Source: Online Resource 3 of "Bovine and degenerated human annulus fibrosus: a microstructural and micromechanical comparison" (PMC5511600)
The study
The authors stretch excised strips of annulus fibrosus (the outer ring of the intervertebral disc) from degenerated human discs and from cow tail discs, image their collagen under the microscope, and measure strains within and between fibre bundles and lamellae.

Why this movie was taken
It is one of three examples of a region where two lamellae meet, here in a cow tail strip (about 2-year-old animals, used as the healthy model). Label-free second harmonic generation shows collagen in greyscale, viewed along the disc radius. The strip is stretched horizontally in 1% steps to 6% applied strain; the 7 frames are probably 0 to 6%. Left: SHG image. Right: the same field, overlaid after the first frame with a colour map of maximum shear strain (colour bar, in %) from 13 × 15 tracked square elements. Each image took about 20 s; no clock is shown. Scale bar 100 µm.

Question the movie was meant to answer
How do the collagen fibres and the two lamellae move and deform as the tissue is stretched, and how is shear strain distributed across the field?

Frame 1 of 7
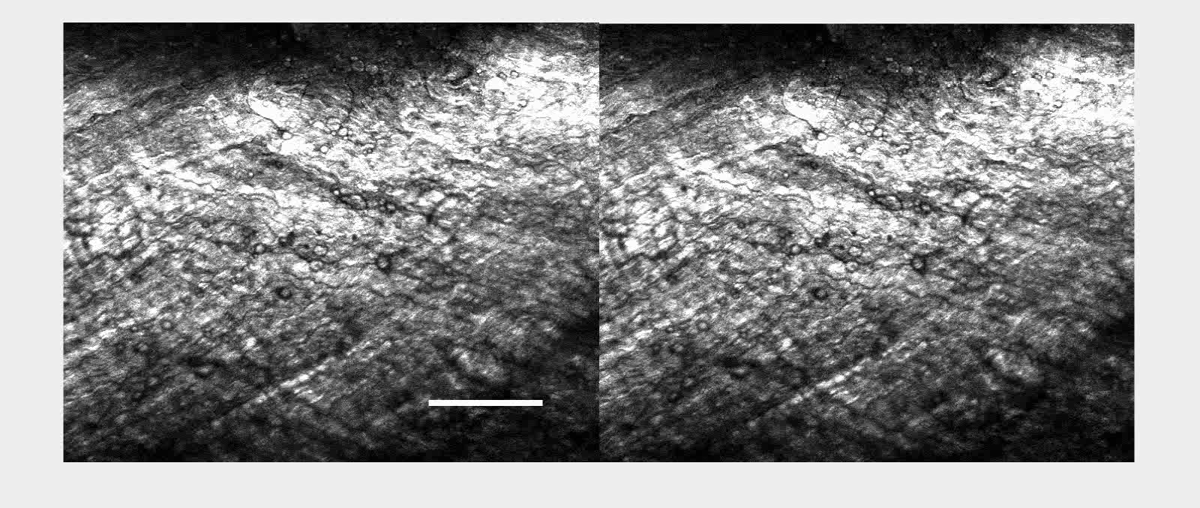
The annulus fibrosus resists disc bulging, bending and twisting with stacked lamellae of mostly type I collagen, whose fibres tilt in opposite directions in neighbouring layers. Under tension, fibres can straighten their crimp, rotate toward the load, slide past one another and finally stretch. The proteoglycan-rich matrix, elastic fibres and cross-bridges between bundles and lamellae determine how far neighbours can move independently. The experiment asks where that movement is accommodated: at the junction, as a slip plane would predict, or within the lamellae.

The tissue is presumably at its unstretched reference state, since no strain map is overlaid yet. Two fibre families are visible: in the lower field, fairly straight bundles rise obliquely to the right, while across the upper middle, wavier bundles descend to the right. The waviness suggests crimp still available to be taken up. The families meet in an interwoven, gradual transition with no open cleft, so the layers appear connected, although a projection through overlapping layers could also blur a sharp interface. Rounded profiles about 10 µm across, clustered near this transition, are probably annulus cells or their lacunae, outlined by the surrounding collagen. Dim margins need not lack collagen, because SHG also varies with fibre orientation and focal depth.

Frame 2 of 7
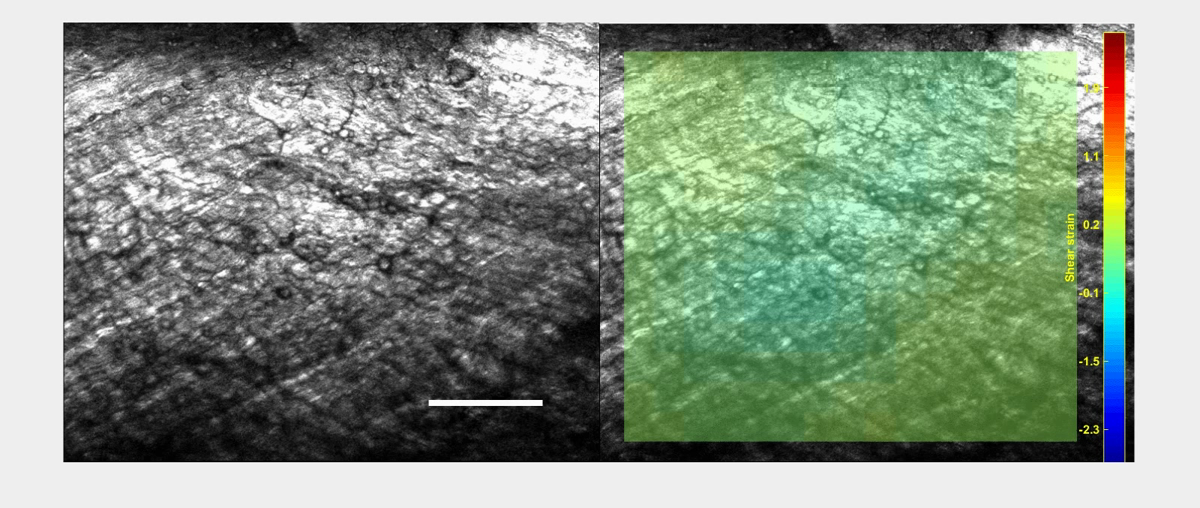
The collagen network takes up the first step, presumably 1% strain, by lengthening about 0.9% along the load and narrowing by a similar amount across it, so most of the applied stretch reaches this field. Signed shear on the map stays near zero over most of the tissue because lengthening with narrowing adds little to it. A broad, modestly negative patch, roughly 0.4% if the colour scale is even apart from one odd label, spans the central transition and nearby rising bundles. It grades smoothly into its surroundings rather than tracing a narrow line along the junction.

The rounded, probably cellular profiles keep nearly the same arrangement, so the surrounding matrix moves together here. A bright rising bundle tilts about 1° toward the load without measurable lengthening, an early sign of rotation; uncrimping probably contributes too. Straight rising fibres are clearer at the upper left while the lower field dims, and fine dark seams stand out among the upper bundles. A small focal shift explains these better than straightening or separation.

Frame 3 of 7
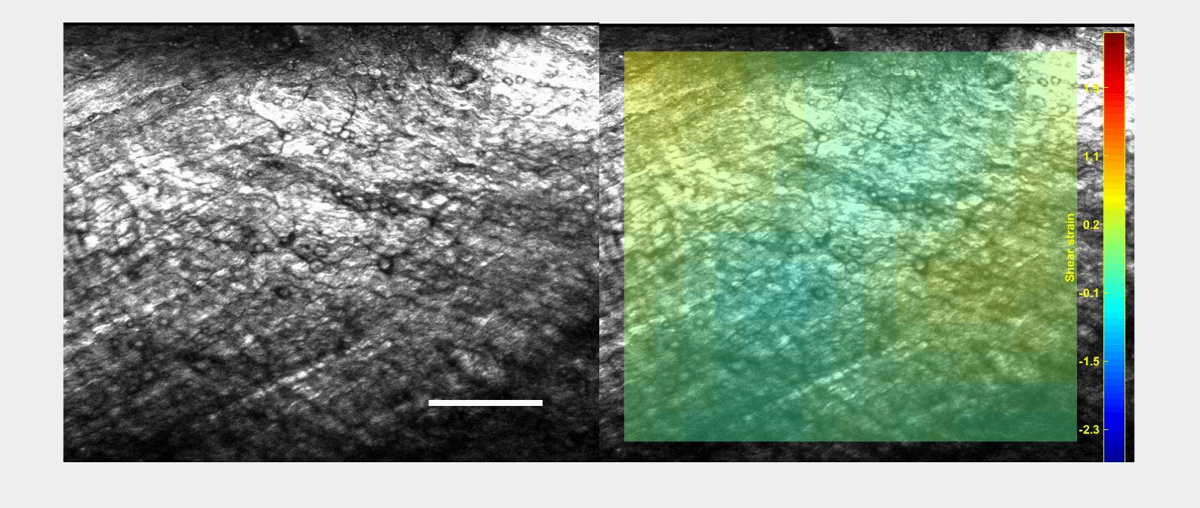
The annulus is now shearing unevenly at what is presumably 2% strain, yet the lamellae still move as a connected sheet. The field has lengthened about 1.6% along the load and narrowed about 1.8% across it, and the rising lamella below the transition narrows more (about 3%) than the descending one above (about 1.3%). Mapped negative shear deepens among the rising bundles just below the transition and extends into the lower field, while weak positive shear appears at the upper left and beside the negative patch on the right. Opposite senses of shear therefore occur within the same lower region, and their boundary partly crosses the fibres instead of following the junction. This argues against a single slip plane, though shear is still small and very narrow sliding could be smoothed out.

The bright rising bundle keeps swinging toward the load, about 2° in all, and regains roughly its starting brightness, probably by returning to focus rather than by straightening. Neighbouring bundles probably uncrimp and rotate by different amounts, with matrix and cross-bridges spreading the mismatch over many fibres. The rounded profiles keep their neighbours, and no seam visibly opens.

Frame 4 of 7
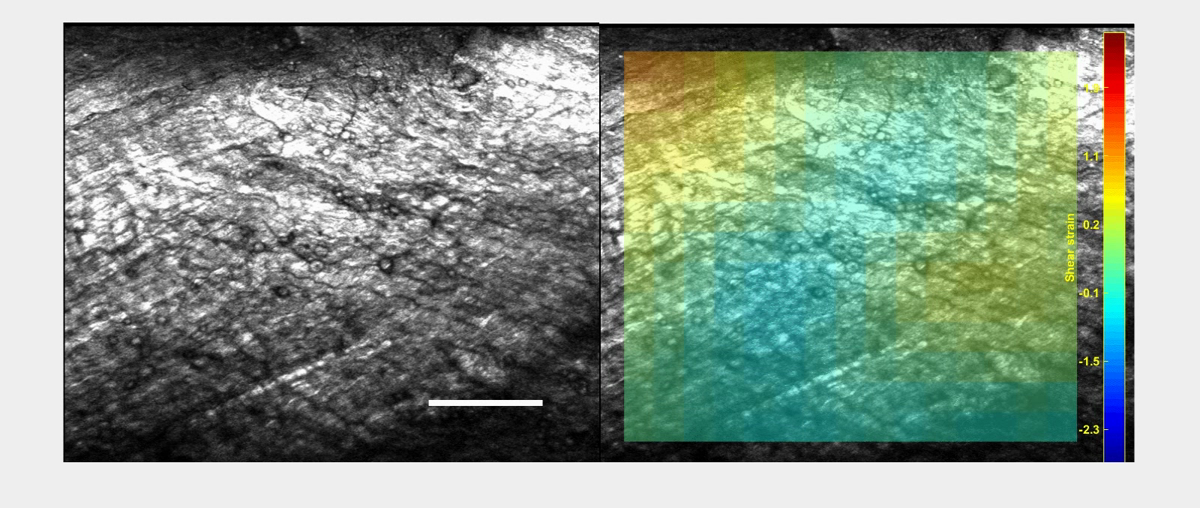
The annulus amplifies the deformation pattern it already had, presumably at 3% strain, rather than starting to slip somewhere new. It has lengthened about 2.4% along the load and narrowed nearly 3% across it; the lower rising lamella has narrowed almost 5%, roughly twice the upper descending one. Narrowing beyond the stretch fits oblique fibres swinging toward the load: the bright rising bundle has turned about 3° while staying the same length within 0.5%. In a model of circumferentially stretched human annulus, axial narrowing likewise exceeds the stretch [PMC7653951].

Mapped positive shear strengthens among the rising bundles at the upper left, and negative shear deepens through the lower rising bundles, the lower margin and the wavier descending bundles above. The patch of opposite sense to the right persists. Because the negative region spans both fibre families, the layers still appear coupled. The strongest mapped shear is about 1%, but it is signed relative to the load direction and leaves out most of the lengthening and narrowing, so it understates total distortion.

The rounded profiles keep their order, but two clear ones have moved about 4% apart along the load, carried with the matrix. A fine dark seam along one descending bundle is clearer without visible widening.

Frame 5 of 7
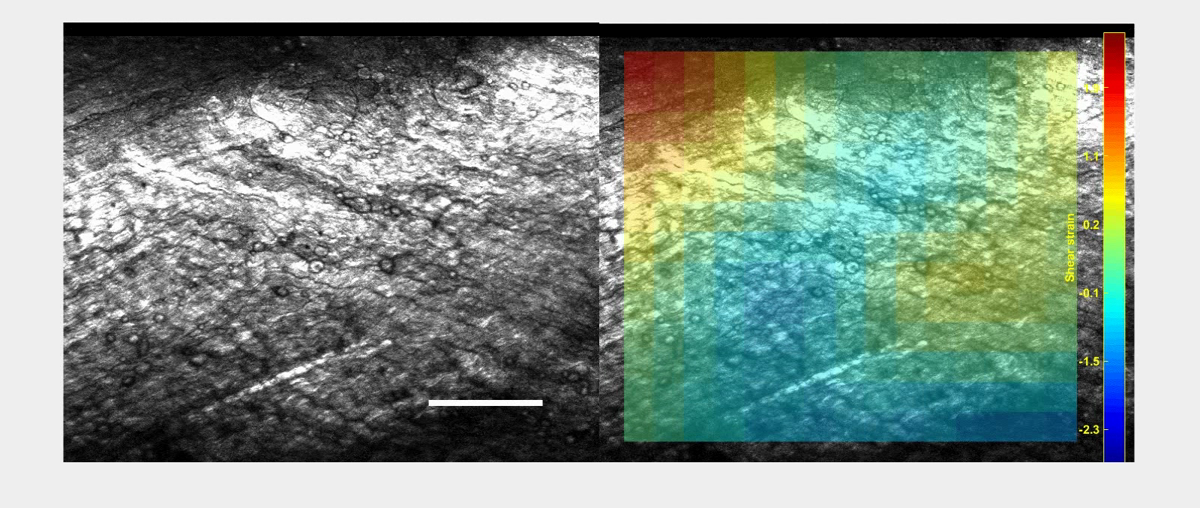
The annulus still deforms as connected lamellae at what is presumably 4% strain, but mapped shear is concentrating inside regions already under shear. Positive shear among the upper-left rising bundles climbs from roughly 1% to about 2%, while negative shear deepens in the lower rising bundles, most at the lower-right margin. The transition changes less and develops no narrow shear band. Underneath this pattern the tissue has lengthened about 3.3% and narrowed about 4%, with the lower rising lamella narrowing nearly 7% against 3% above.

The two families accommodate this differently. The bright rising bundle has swung about 4° toward the load and lengthened less than 1%, whereas a wavy descending bundle has lengthened about 3.4% end to end at nearly constant tilt. The rising bundle therefore mainly rotates, while the descending one probably takes up crimp, with matrix carrying the mismatch.

At the upper left, the rising fibres dim while that descending bundle becomes more continuous, its seam sharper but not clearly wider. Tilt or a shift in depth has probably brought more of the overlapping descending layer into focus, which could distort tracking where positive shear peaks. The rounded profiles keep their neighbours and spread with the surrounding tissue along the load.

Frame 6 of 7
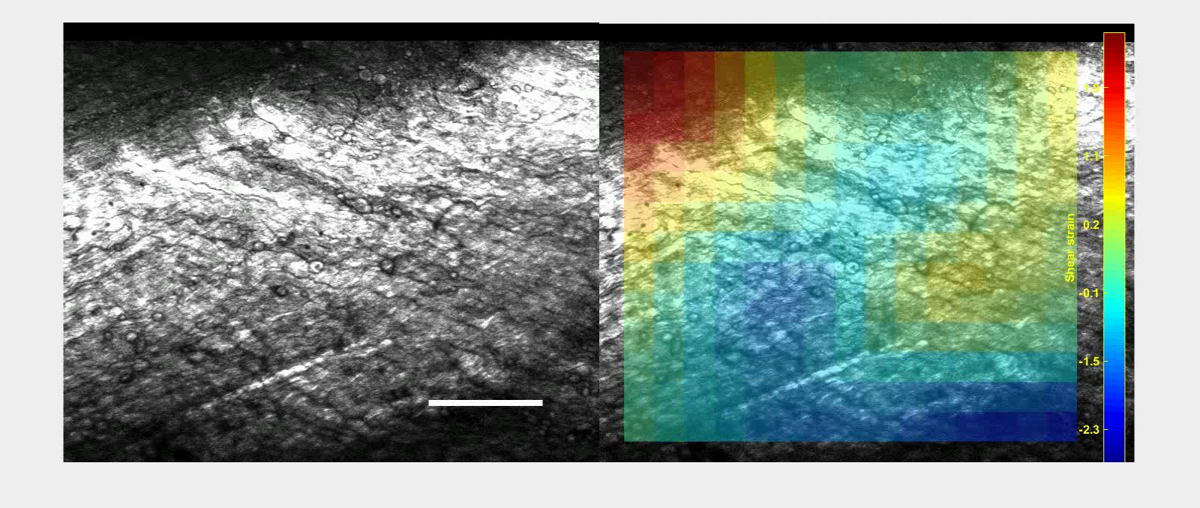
The annulus keeps enlarging the same shear pattern at what is presumably 5% strain, and the lamellae still show no slip plane. Mapped positive shear among the upper-left rising bundles passes 2% and reaches slightly further inward, while negative shear reaches about 2% along the lower-right margin. The weaker patches of opposite sense beside the transition strengthen only modestly, so the junction spreads the mismatch between layers, probably through cross-bridges and interwoven fibres. The whole field has now lengthened about 4% along the load, narrowed about 5% across it and turned about 2°, and the bright rising bundle has rotated about 5° with only about 1% lengthening.

The rising fibres at the upper left fade further, leaving the descending bundle beside them more exposed. This supports continued tilt or movement out of the focal plane, and makes the peak shear there the least reliable value on the map. The descending bundle's seam stays wavy and does not clearly open although the bundle has lengthened about 4% end to end, so its collagen probably still holds some crimp; fibre recruitment is incomplete even now. The rounded, probably cellular profiles keep their neighbours, but their spacing continues to widen along the load and tighten across it.

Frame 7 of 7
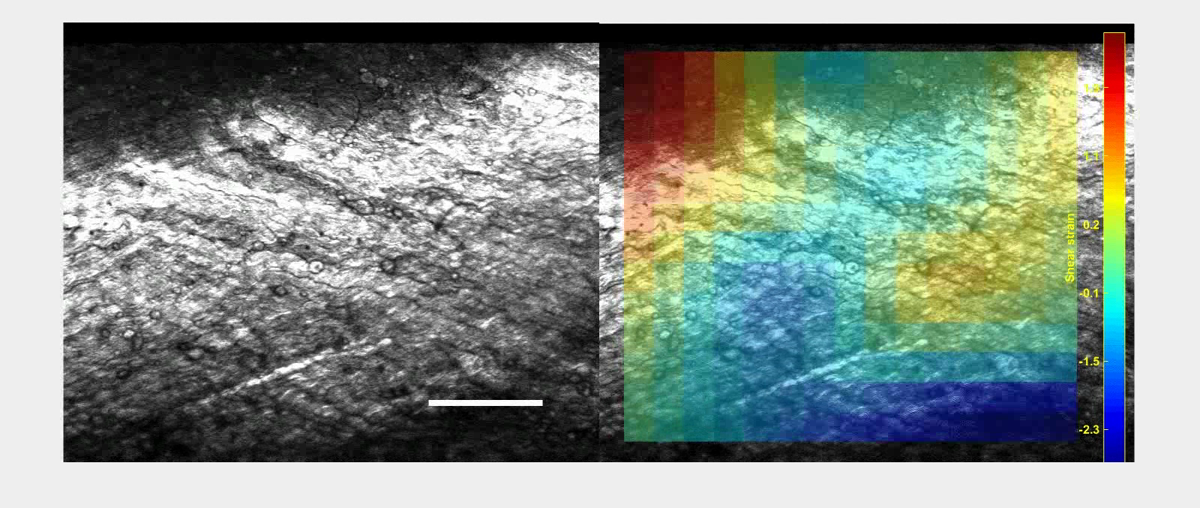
The annulus reaches what is presumably 6% strain with its lamellae still joined, having lengthened about 5% along the load and narrowed about 6% across it. The lower rising lamella has narrowed about 11%, the descending one above about 5%. The bright rising bundle has swung from about 24° to 17° from the load while lengthening only about 1%; a descending bundle has lengthened about 5% without net rotation, because the whole field turned nearly 3° the other way. Nearly unstretched fibres rotating in a narrowing lamella must shear past one another within it, and shear resolved along the rising fibres is indeed largest in the lower field, about 10–17%, against about 5% at the right.

The map shows signed shear of mostly 2–2.5% at most: negative shear spreads along the lower margin into a continuous band away from the junction, and positive shear grows at the upper left, where fading leaves the peak doubtful. These small values understate distortion, since lengthening and narrowing together amount to about 6% maximum shear.

No seam opens and the descending seam stays wavy, consistent with incomplete uncrimping. The rounded profiles keep their neighbours while spreading along the load. This region therefore favours fibre rotation, uncrimping and distributed shear within lamellae over a discrete slip plane, although sliding of a few micrometres could be missed.

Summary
The annulus carries tension through stacked collagen lamellae whose fibres tilt in opposing directions. Crimp, fibre rotation and sliding accommodate stretch, while matrix, elastic fibres and cross-bridges limit relative movement. No clock is shown; each frame is presumably 1% applied strain, and the field lengthens steadily by about 0.8% per frame.

At rest (frame 1), straight rising bundles and wavier descending bundles meet in an interwoven transition. By frame 7 the field has lengthened about 5% along the load, narrowed about 6% across it and turned nearly 3°. The rising lamella below the transition narrows about 11%, twice as much as the descending one above. One bright rising bundle swings from about 24° to 17° from the load while lengthening only about 1%; a wavy descending bundle lengthens about 5% end to end with no net rotation. Mapped shear is near zero in frame 2, uneven by frame 3, then grows in place, peaking at the upper left and in a band along the lower margin by frame 7. No cleft opens and some waviness persists. Rotation of rising fibres is measured; uncrimping of descending ones is the likely explanation for their lengthening.

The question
Largely answered for this region. The two lamellae move as a connected sheet: neighbours stay neighbours, though rounded profiles spread along the load, and no gap or narrow shear band follows the junction. The rising lamella deforms mainly by rotating nearly unstretched fibres toward the load and narrowing. Mapped shear has opposite senses in neighbouring regions, grows mainly where it began and peaks near 2–2.5% away from the transition. It behaves like signed shear relative to the load direction, so it understates distortion: lengthening and narrowing together give about 6% maximum shear, and shear along the rising fibres reaches about 10–17% in the lower field. Shear is therefore distributed within lamellae. Narrowing exceeding the stretch agrees with a model of circumferentially stretched human annulus, in which the tissue also thickens radially [PMC7653951]. Sliding of a few micrometres could be missed, fading fibres make the upper-left peak uncertain, and crimp was not measured separately.

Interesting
1. One clear rounded profile stays about 12 µm across in both directions although the surrounding tissue lengthens and narrows. Stiff pericellular matrix may shield cells, but the expected change, about 1 µm, is near what the image can resolve and other profiles change with focus. Low confidence. Test with live-cell and collagen VI labelling, measuring cell and matrix strain together.

2. Fine dark lines in the upper field, one running across the fibres (frames 1, 3 and 4), could be elastic fibres or cross-bridges that give no SHG, or small cracks or folds. Low confidence. Two-photon elastin fluorescence and z-stacks would distinguish them, and elastase would test whether they couple bundles.

3. The bright rising bundle in the lower field, already beaded in frame 1, rotates about 6° yet lengthens only about 1%. It may be nearly straight collagen that turns before it stretches, shearing the matrix beside it; its changing brightness is probably focus. Moderate confidence in the rotation, low in the cause. Test with z-stacks and polarisation-resolved SHG at each step, then unload to see whether it reverses.

